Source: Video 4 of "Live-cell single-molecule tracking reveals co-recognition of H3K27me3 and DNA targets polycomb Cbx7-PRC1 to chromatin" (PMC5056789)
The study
The authors track single molecules of Polycomb Cbx proteins (Cbx2, 4, 6, 7 and 8) in living mouse embryonic stem cells, and combine this with gene knockouts, protein mutants and biochemistry, to study how these proteins are targeted to chromatin.

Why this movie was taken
It is one of a set with one movie per Cbx protein in wild-type (PGK12.1) cells. Here Cbx4 carries an N-terminal HaloTag; the fusion gene is stably integrated and expressed at a basal level, without doxycycline induction. HaloTag is labelled with the dye Janelia Fluor 549, sparsely so that individual molecules can be seen; spots are labelled HaloTag-Cbx4 molecules. There is a single panel and channel, shown in green (a display colour). Imaging is by inclined (HILO) illumination, and tracks are a 2D projection of 3D motion. Exposure is 30 ms with no dark interval; 500 frames, printed clock 0 to 14970 ms. Scale bar 2 µm. No nuclear outline or chromatin marker is shown.

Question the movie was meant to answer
How do individual Cbx4 molecules move in these cells, and what share of them, if any, moves as slowly as chromatin?

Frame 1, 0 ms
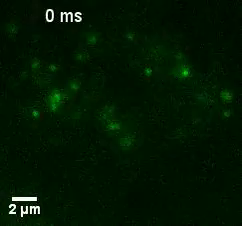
The system is Polycomb repression in the nucleus of a mouse embryonic stem cell, followed through one subunit, Cbx4. From other work, PRC2 methylates histone H3 at lysine 27, and Cbx proteins can read this mark through their chromodomain. Their C-terminal box joins them to RING1B in PRC1, which ubiquitinates H2A and helps keep developmental genes silent. Each Cbx4 molecule must find its sites by diffusing through the nucleoplasm, colliding with chromatin and sometimes staying. The movie asks how Cbx4 divides its time between these states. A freely diffusing molecule can cover several hundred nanometres during one 30 ms exposure and smears out, whereas a bound one moves only with the chromatin and stays sharp.

At the start, roughly fifteen to twenty Cbx4 signals are visible, a sparse sample of the pool. Some are compact, as expected for slow molecules; others are hazy, either from rapid motion or from lying out of focus. One bright, elongated patch probably holds several molecules close together, perhaps in a Polycomb-rich region. Signals are nearly absent from the lower part of the field, which probably lies outside the nucleus or nuclei, though no outline confirms this. One frame cannot establish binding; that requires seeing which molecules stay put.

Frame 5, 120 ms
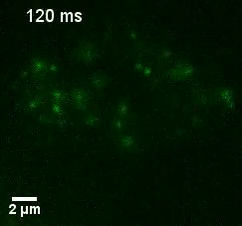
Cbx4 is already separating into slow and fast behaviour. A few molecules hold position in all five exposures: one sharp spot near the centre of the occupied area, a fainter one toward its left side, and a hazy one at its lower edge, which is probably slow but out of focus. Staying within a small fraction of a micrometre for 120 ms is what chromatin-bound Cbx4 should do, though this is too short to measure residence.

Elsewhere, signals blur, shift or vanish between exposures, as expected for molecules diffusing through the nucleoplasm and out of the thin focal layer. One compact spot appears at 60 ms, stays through 90 ms and is gone by 120 ms, perhaps a brief chromatin encounter; defocus or bleaching could also end it. The bright elongated patch resolves into two spots about 1 µm apart, confirming multiple molecules but weakening my suggestion of one compact Polycomb-rich region.

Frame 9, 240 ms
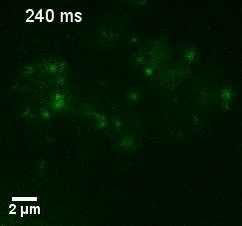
A small set of Cbx4 molecules remains confined while most others keep exchanging position, strengthening the case for a chromatin-bound fraction within a mostly mobile pool. The sharp central molecule has now held its place for nine exposures, drifting by no more than about 0.1 µm between 120 and 240 ms. The fainter left-hand one, and a dim one just above the hazy lower spot, also stay put. Free diffusion would probably have carried them out of view by now, so attachment to chromatin, directly or through PRC1, is the likeliest brake; the specific contact is not visible.

Around them, Cbx4 appears compact for a single exposure at 150 ms on the left and at 180 ms below the central molecule, then is lost, perhaps after brief collisions. A streak over 1 µm long at 240 ms suggests rapid motion, or overlapping molecules. On the crowded left side, the closely spaced pair blurs and reforms, so individual identities cannot be followed there.

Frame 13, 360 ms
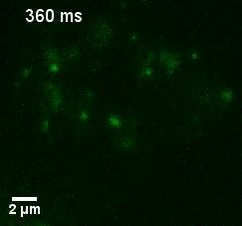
Cbx4 keeps the same split, with a few molecules held in place while the rest sample the nucleoplasm, and the held ones now include some at different depths. The sharp central molecule has lasted thirteen exposures with no net shift above about 0.1 µm; it is slightly dimmer at 360 ms but just as sharp, so nothing suggests a loosening contact. A dim molecule above the hazy lower one, the hazy lower one itself and a hazy one at the far right also persist, consistent with chromatin attachment.

Just above the hazy lower spot, the dim molecule is joined at 300 ms by a second signal about 0.6 µm away. By 330 ms one brighter spot remains, and it is elongated at 360 ms. Two Cbx4 molecules may have converged on nearby chromatin, but one leaving while the other sharpened would look similar.

On the left, patches stretch and re-form every 30 ms, indicating mobile Cbx4, though crowding prevents assigning identities.

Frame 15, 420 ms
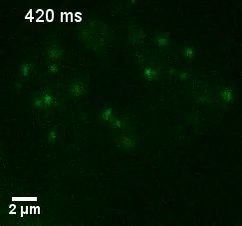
Cbx4 molecules now seem to show a gradient of mobility, not just held or free. The sharp central molecule has lasted fifteen exposures in place; a shoulder at 420 ms may be a neighbour. The hazy lower and far-right molecules also stay put, as expected if chromatin holds them.

Just above the hazy lower spot, the elongated signal splits into two about 1.1 µm apart at 420 ms. That favours two molecules sharing the spot, though a new arrival could look the same, and any shared chromatin contact was short or loose.

On the upper right, a compact spot shifts about 0.3 and then 0.2 µm, while one on the lower left takes two steps near 0.6 µm. If each is a single molecule, the first could be slowed by repeated transient contacts and the second mostly diffusing. Elsewhere, a compact molecule left of the splitting pair is lost by 390 ms, through departure, defocus or bleaching.

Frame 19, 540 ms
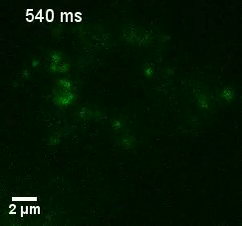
Cbx4's held fraction now stands out more clearly, because mobile molecules come and go around the ones that stay. The sharp central molecule has lasted nineteen exposures, and its 420 ms shoulder is gone, which fits a passing neighbour; the hazy lower and far-right molecules also persist, as expected for chromatin attachment.

In the pair just above the hazy lower molecule, the lower partner stays within about 0.1–0.2 µm while the upper one shifts and is lost by 540 ms. This corrects my earlier view of a loose shared contact: one molecule was probably held throughout while a mobile one passed by.

At the far left, an elongated signal separates into two molecules about 1.1 µm apart. One barely moves from 480 ms; the other takes small steps, probably slowed by transient contacts. The lower-left signal keeps jumping but remains within about 1 µm, so it may be more confined than I suggested. Beside them, the crowded molecules blur at 510 ms and re-form as bright clusters, too mixed to call recruitment.

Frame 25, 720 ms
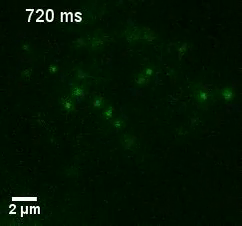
Mobile Cbx4 is sampling the space around held molecules without joining them. Just above the hazy lower molecule, a second Cbx4 approaches the held partner from about 0.8 µm at 600 ms, overlaps it at 660 ms, then lies about 1.2 µm away by 720 ms, while the held one barely shifts. A projected overlap need not be contact, but no capture follows. The central molecule, now in its 25th exposure, likewise has a hazy companion that repeatedly appears within roughly 1 µm, or several passing molecules.

The crowded left side thins, through departure, defocus or bleaching, leaving the left-hand Cbx4 in clear view within about 0.1 µm of where it was at the start, so it was probably chromatin-bound throughout the crowding. Below it, two molecules separate to about 1.3 µm.

Beside the steady far-right molecule, another sharpens but keeps stepping 0.3–0.5 µm within a small region, suggesting local confinement rather than firm binding. The jumping lower-left molecule is lost after 600 ms, leaving its confinement unresolved.

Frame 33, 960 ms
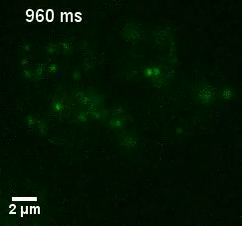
Held Cbx4 molecules outlast a brief local crowding of mobile ones. On the left, the two neighbouring molecules seen at 720 ms give way to a bright patch nearly 2 µm across at 810–870 ms, which then breaks up into faint signals by 960 ms. Assembly and loss within about 150 ms suggest several diffusing molecules overlapping in projection, rather than stable recruitment to a Polycomb domain.

At the patch's edge, one Cbx4 stays within about 0.2 µm through 840 ms and reappears there at 930 ms, but the nearest compact spot is about 0.6 µm away at 960 ms. That could be release from chromatin, or a different molecule.

The central molecule, now in its 33rd exposure, the left-hand one and the far-right one barely move, as expected for chromatin attachment. At 960 ms the central molecule has a compact neighbour 0.6 µm away, too newly arrived to call bound. The far-right molecule's neighbour blurs but remains in its small region, consistent with confined motion, partly in depth.

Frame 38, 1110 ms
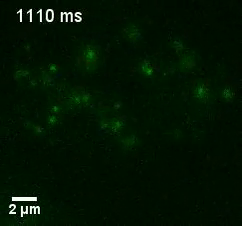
Mobile Cbx4 keeps visiting held molecules without being captured. The central molecule, now in its 38th exposure, loses the neighbour seen at 960 ms by 1020 ms, so that approach was at most a brief contact. Just above the hazy lower molecule, the held partner stays within about 0.2 µm while signals beside it merge, separate and rearrange every 30 ms. The left-hand and far-right molecules also hold position, as does a hazy one at the top centre, probably chromatin-bound but out of focus.

One Cbx4 may have just slowed: a hazy molecule on the upper left shifts about 0.3 µm after 1020 ms, then stays within about 0.1 µm from 1050 to 1110 ms. Capture by chromatin is possible, but four exposures cannot exclude chance.

The left-side crowding re-forms at 1020–1050 ms and fades again, still favouring passing molecules, although its recurrence there could reflect a locally Cbx4-rich region.

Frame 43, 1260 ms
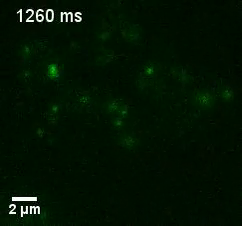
A mobile Cbx4 has met a held one on the upper left: the left-hand molecule that has kept its place since 0 ms. It stays within about 0.1 µm from 1110 to 1200 ms, when a second appears about 0.7 µm away. Both blur into an elongated patch at 1230 ms and form one bright signal at 1260 ms. The first molecule's site still lies within that signal, so two or more Cbx4 molecules probably overlap there; shared chromatin binding would need them to stay together.

The hazy upper-left molecule that seemed to slow keeps its place only until 1140 ms, then shifts or is replaced, so any capture was brief.

On the lower left, one of two neighbours stays within about 0.1 µm throughout, while the other wanders slightly and fades by 1260 ms, through release, defocus or bleaching. The central molecule, in its 43rd exposure, and the far-right one remain held. The far-right one's neighbour drifts about 0.6 µm, mostly after 1170 ms, suggesting looser confinement.

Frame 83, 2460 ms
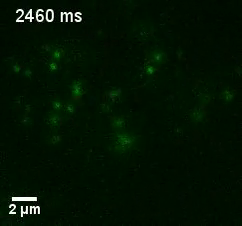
Cbx4's held molecules now look stable on a timescale of seconds, with five sites filled in every exposure over another 1.2 s. The central Cbx4 is within about 0.2 µm of where it started, about 2.5 s into the movie. The far-right one, the hazy lower one and its partner just above also stay in place. The partner becomes dimmer, perhaps as chromatin carries it in depth. With no empty 30 ms exposure at any of the five, replacement by new molecules is unlikely.

The upper-left overlap ends within about 0.1 s: one compact Cbx4 remains within about 0.2 µm to 2460 ms, where a newcomer lies 1 µm away. This argues against lasting shared binding; the original molecule was probably held while the visitor left or bleached.

The far-right molecule's neighbour, if it is one molecule, ranges over more than 1 µm, so I overstated its confinement. Elsewhere, mobile Cbx4 keeps turning over. The hazy lower signal broadens at 2460 ms, perhaps from a passing molecule.

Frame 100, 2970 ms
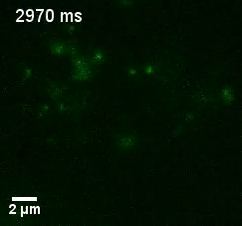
Cbx4's held fraction is now starting to turn over, so I was too quick to treat all five sites as equally stable. The compact upper-left molecule keeps its place to 2610 ms and is gone in the next exposure, after about 2.6 s at that site since the movie began. It vanishes from nearly full brightness, as expected for one molecule bleaching or releasing and diffusing away, rather than sinking slowly out of focus. The partner above the hazy lower molecule is missing from its site after about 2.5 s, apart from mobile signals nearby, having been there since 90 ms; it had dimmed first, so movement in depth is also possible.

The central, far-right and hazy lower molecules remain within about 0.2 µm, now approaching 3 s, as expected for longer-lived chromatin attachment.

Capture may also be occurring. The upper-left newcomer shifts about 0.5 µm by 2550 ms, then stays within roughly 0.2 µm through 2970 ms. Below it, another Cbx4 holds until 2700 ms, then dims and shifts or is replaced. Broad patches forming and dispersing nearby still look like mobile molecules.

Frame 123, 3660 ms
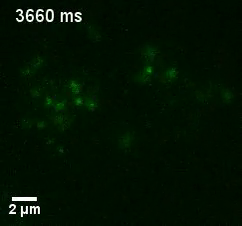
Cbx4 now gains a held molecule on the left in what looks like a capture, so the held fraction is probably being refilled as well as lost. On the lower part of the crowded left side, the site is empty at 3150 ms. A compact molecule lies about 0.7 µm away at 3180 ms, a fainter signal is almost at the site at 3210 ms, and a sharp one is in place from 3240 ms, staying within about 0.1–0.2 µm through 3660 ms. A visible approach followed by a stop fits diffusing Cbx4 attaching to chromatin, though two molecules, one leaving and one coming into focus, could mimic it.

About 1.4 µm to its left, another site is occupied within roughly 0.2 µm from 2970 ms onward. At 3540 ms a brighter signal overlaps it, and two spots lie there by 3660 ms, so a mobile Cbx4 probably came close. A neighbour above shifts about 1 µm per view, as expected without attachment.

The central Cbx4 remains within about 0.2 µm after 3.66 s. The far-right and hazy lower ones keep their places but fade gradually, as several overlapping molecules bleaching one by one would, or one slowly leaving focus.

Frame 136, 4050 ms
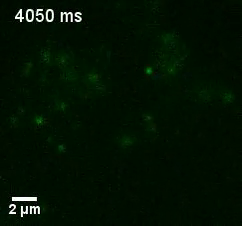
Cbx4's newly held molecules on the left have different fates. The one that was apparently captured at 3240 ms stays within about 0.1 µm through 3930 ms and is gone at 3960 ms, so it was held for roughly 0.7 s. It is lost within two exposures from full brightness, which suits release from chromatin or bleaching better than slow defocus. Its left-hand neighbour dims, blurs and recovers within about 0.3 µm, as expected if one molecule stays attached while others pass.

Two lower-left molecules persist differently. One sharpens and stays within about 0.2 µm, probably bound, while the other remains compact from 3840 ms but wanders up to 0.4 µm, suggesting looser contact or more mobile chromatin.

The central Cbx4 has held for 4.05 s, and a neighbour 0.9 µm away at 3780 ms is not captured. The far-right signal keeps its place at less than half its starting brightness, still consistent with gradual bleaching of more than one molecule. Above and to the right of the central molecule, a broad haze of probably mobile Cbx4 replaces a compact signal.

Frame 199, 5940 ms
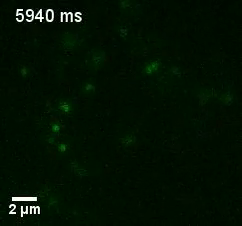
Cbx4's chromatin-bound fraction now includes molecules held for about 6 s, while much of the rest keeps exchanging. The central Cbx4 stays within about 0.2–0.3 µm as signals appear beside it at varying distances; at 5940 ms a second spot about 0.6 µm away makes it look double, probably another passing molecule. The far-right and hazy lower signals also keep their places while fading slowly.

The lowest of the lower-left molecules stays within about 0.2 µm for another 1.9 s, strengthening the case for binding. A faint signal about 1 µm from it is in place in most exposures, and had already been there, dimmer, in the first seconds, so it is one of the longest-held signals. Their brighter neighbour is lost from its site by 4680 ms. A site above them stays occupied within about 0.3 µm, though overlaps leave identities unclear. The far-left molecule that barely moved from 480 ms shifts about 0.4 µm near 5.3 s, perhaps letting go and re-attaching nearby, or being replaced.

Cbx4 also appears near the bottom edge, so the lower field is not wholly outside nuclei, as I suggested; a neighbouring nucleus may lie there.

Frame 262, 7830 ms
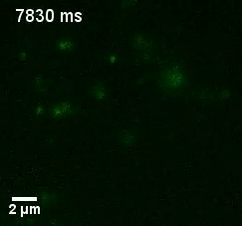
Cbx4's sharpest long-held molecule has finally been lost, while other sites fill, so even the stable fraction turns over. At the central site, a visitor overlaps the held Cbx4 at 5970–6000 ms, most of the brightness disappears in one exposure at 6030 ms, and the faint remainder is gone from 6300 ms, after nearly 6.3 s. The sudden drop favours bleaching or release. The hazy lower signal stays within about 0.2 µm of its slow path, and the far-right one shifts about 0.3–0.4 µm, slow enough for drifting chromatin to be carrying it.

Two compact lower-left molecules disappear, at about 6.0 and 6.5 s. Just above them, a bright newcomer overlaps an already occupied site at 5970 ms, and from 6030 ms a new position about 0.7 µm away stays filled within about 0.2 µm, which fits a capture beside a held neighbour. In the upper centre, a compact Cbx4 appears at 7260 ms, wanders within about 1 µm for a quarter of a second, and from about 7.5 s stays within 0.1 µm. This too looks like slowing onto chromatin, although a second molecule alongside leaves identity uncertain. An upper-left site is held within roughly 0.3 µm from about 6.5 s. Elsewhere, mostly mobile Cbx4 still rearranges between exposures.

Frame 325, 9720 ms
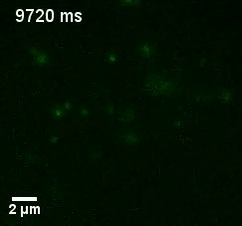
Cbx4 keeps a small held set amid steady exchange, and held molecules can sit close together without merging. The lower-left site filled since 6030 ms stays within about 0.1–0.2 µm. Its companion, faint at first, recurs about 0.9 µm away in nearly every exposure and lies close to the site that was occupied before the newcomer arrived. That favours a neighbouring molecule over repeated visitors: two Cbx4 molecules probably attached to nearby chromatin, while a signal to their right lingers from 8460 to 9090 ms and then is gone.

The compact upper-central molecule stays within 0.1 µm for 1.9 s, dimming at 9090 ms and recovering in place. Below the pair, the faint Cbx4 signal seen since the first seconds is still at its site and becomes brighter after about 8 s, as expected if chromatin carries it closer to focus. The compact upper-left molecule disappears by 8460 ms, and mobile signals follow. The far-right and hazy lower sites remain occupied within about 0.3 µm, approaching 10 s. On the right, a bright haze disperses and reappears elsewhere, as expected for diffusing Cbx4.

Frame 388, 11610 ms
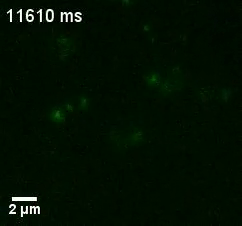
Cbx4's held molecules keep turning over one at a time. The compact upper-central molecule stays put until about 10140 ms and is gone in the next exposure, after some 2.6 s fixed there. The faint lower-left site stays filled to 11400 ms and then empties within an exposure, having been occupied in most exposures since the movie began, about 11 s. Release from chromatin or bleaching could end either so abruptly.

The main lower-left site stays occupied, now for over 5.5 s. Its companion shifts about 0.4 µm away between 10.6 and 10.8 s and then holds the new position within about 0.2 µm, so it may have let go and re-attached nearby, been carried by local chromatin, or been replaced. Near the top, another Cbx4 sharpens and holds within about 0.2 µm from about 10.3 to 11.4 s, then moves by about 0.5 µm, which fits capture for about a second.

The far-right site remains filled but faint, while the hazy lower one creeps about 0.4–0.5 µm, perhaps with its chromatin. On the right, haze changes shape but keeps recurring in one region, so mobile Cbx4 may be locally enriched there, rather than simply dispersing.

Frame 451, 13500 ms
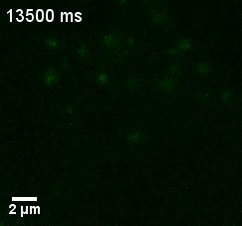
Cbx4's second long-held molecule, on the lower left, is now lost after another molecule meets it. Its site stays filled within about 0.2 µm to about 12240 ms, some 6.2 s in all. From 12270 ms a second compact signal overlaps it, and the two separate, merge and shift within roughly 1 µm for half a second. By 12870 ms one signal remains about 0.3 µm away, and the site is empty from 12990 ms. The held molecule may have come loose or exchanged with the visitor, but the overlap hides which one bleached or left. Its companion is occupied to about 12.75 s and then lost, with a faint signal there again at 13500 ms.

On the right, I was too quick to call the haze mobile: one hazy patch and a fainter signal above it recur within about 0.2 µm in nearly every view. They could be slow, out-of-focus Cbx4 on chromatin, but a broad fixed haze also appears in the companion movie of freely diffusing HaloTag-NLS, so stationary background is possible too. The far-right and hazy lower sites remain filled past 13 s, though passing molecules distort the lower one.

Several Cbx4 signals appear across the upper left at 13500 ms, too recently to call captured.

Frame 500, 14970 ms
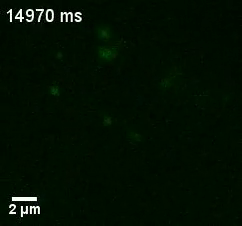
Cbx4 ends the movie as it began, with a few molecules held among a largely mobile pool. None of the upper-left signals seen at 13500 ms keeps its place to 13740 ms, so no lasting capture followed. New signals there shift by roughly 0.5 µm or more between views or vanish, and a broad double patch at 14730 ms is gone by 14970 ms, as expected for diffusing molecules.

Near the top, a hazy Cbx4 recurs from 13980 ms and becomes more compact by 14730 ms, staying within about 0.1 µm to the end, perhaps after slowing on chromatin or moving into focus.

The hazy lower site remains filled within about 0.2 µm, so it has been occupied in nearly every exposure for 15 s, and the right-hand haze also persists. The lower signal is nearly twice as wide as a sharp molecule and fades gradually without the sudden loss seen at the compact sites, so it may be several out-of-focus Cbx4 molecules, or stationary background, rather than one long-bound molecule. The far-right signal, which also faded gradually, falls almost to background. A minority of Cbx4 looks as slow as chromatin, but its share requires measuring many complete tracks.

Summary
Cbx4 links PRC1 to chromatin; from other work, its chromodomain can read H3K27 methylation and its C-terminal box binds RING1B, and in mouse ES cells Cbx4 is recruited to target genes mainly where PRC2.1 has placed H3K27me3 (PMC10168607). To reach its sites it must diffuse, collide and sometimes stay. Throughout the movie, Cbx4 showed a range of mobility. Many molecules blurred, shifted or vanished between exposures, while a few held position. The central site stayed filled within about 0.2–0.3 µm from 0 to about 6.3 s, a left-hand molecule from 0 to 2.6 s, a lower-left one from 6.0 to about 12.3 s, and a faint lower-left signal in most exposures for about 11 s. On the left, one molecule approached, stopped at 3.24 s and was lost after about 0.7 s, which looks like a capture. Mobile Cbx4 often passed held molecules without visible lasting capture. The hazy lower site was filled for 15 s, but its width and smooth fading suggest several molecules or background. Visible signals fell from fifteen to twenty at 0 ms to about seven at 14970 ms, probably mainly through bleaching of the sparse label.

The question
The movie answers this partly. Cbx4 moves heterogeneously: a minority is as confined as chromatin-bound protein should be, while others diffuse or move with intermediate freedom. The best evidence is that five sites were filled in every exposure from 1260 to 2460 ms while neighbours came and went. In the set's histone H2A movie, held molecules shift by a median of about 0.11 µm in 0.5 s, the same as held Cbx4 here, so the slow molecules do move like chromatin. As a rough guide from one cell each, about 30% of Cbx4 signals in the first 3 s lay in confined runs of at least 0.4 s, against 56% for H2A and 10% for freely diffusing HaloTag-NLS. In other work in these cells, about 20% of the PRC1 subunit RING1B was bound, against 59% for H2B and 11% for NLS (PMC7873255). The figure here is not a bound fraction: crowding mixes identities, fast molecules blur and are undercounted, and haze may be counted as held. The share needs many tracks fitted with a diffusion model.

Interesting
1. Some Cbx4 molecules were held for less than a second, others for about 6 s. This could separate brief chromatin sampling from stable PRC1 attachment. Confidence is low: compact H2A runs present at the start of its movie, imaged the same way, lasted a median of only about 2 s, so bleaching and defocus alone end tracks on this scale. Exposures with varied dark intervals, using chromodomain or Cbox mutants and histone as a bleaching control, would test it.

2. Some Cbx4 is also held for seconds in the set's Eed-knockout movie, where PRC2 should not function, so contacts other than H3K27me3 may hold part of it. Confidence is low, from one cell each. Comparing bound fractions over many cells, with and without the Cbox, would test it.

3. New held molecules sometimes settled beside held ones: one stopped about 0.7 µm from an occupied lower-left site at 6.0 s, and crowded patches repeatedly formed and dispersed on the left. A Polycomb-rich region might concentrate Cbx4, but chance overlap in projection is equally plausible. Confidence is low. Mapping track density against labelled RING1B, with randomised positions as a control, would test it.

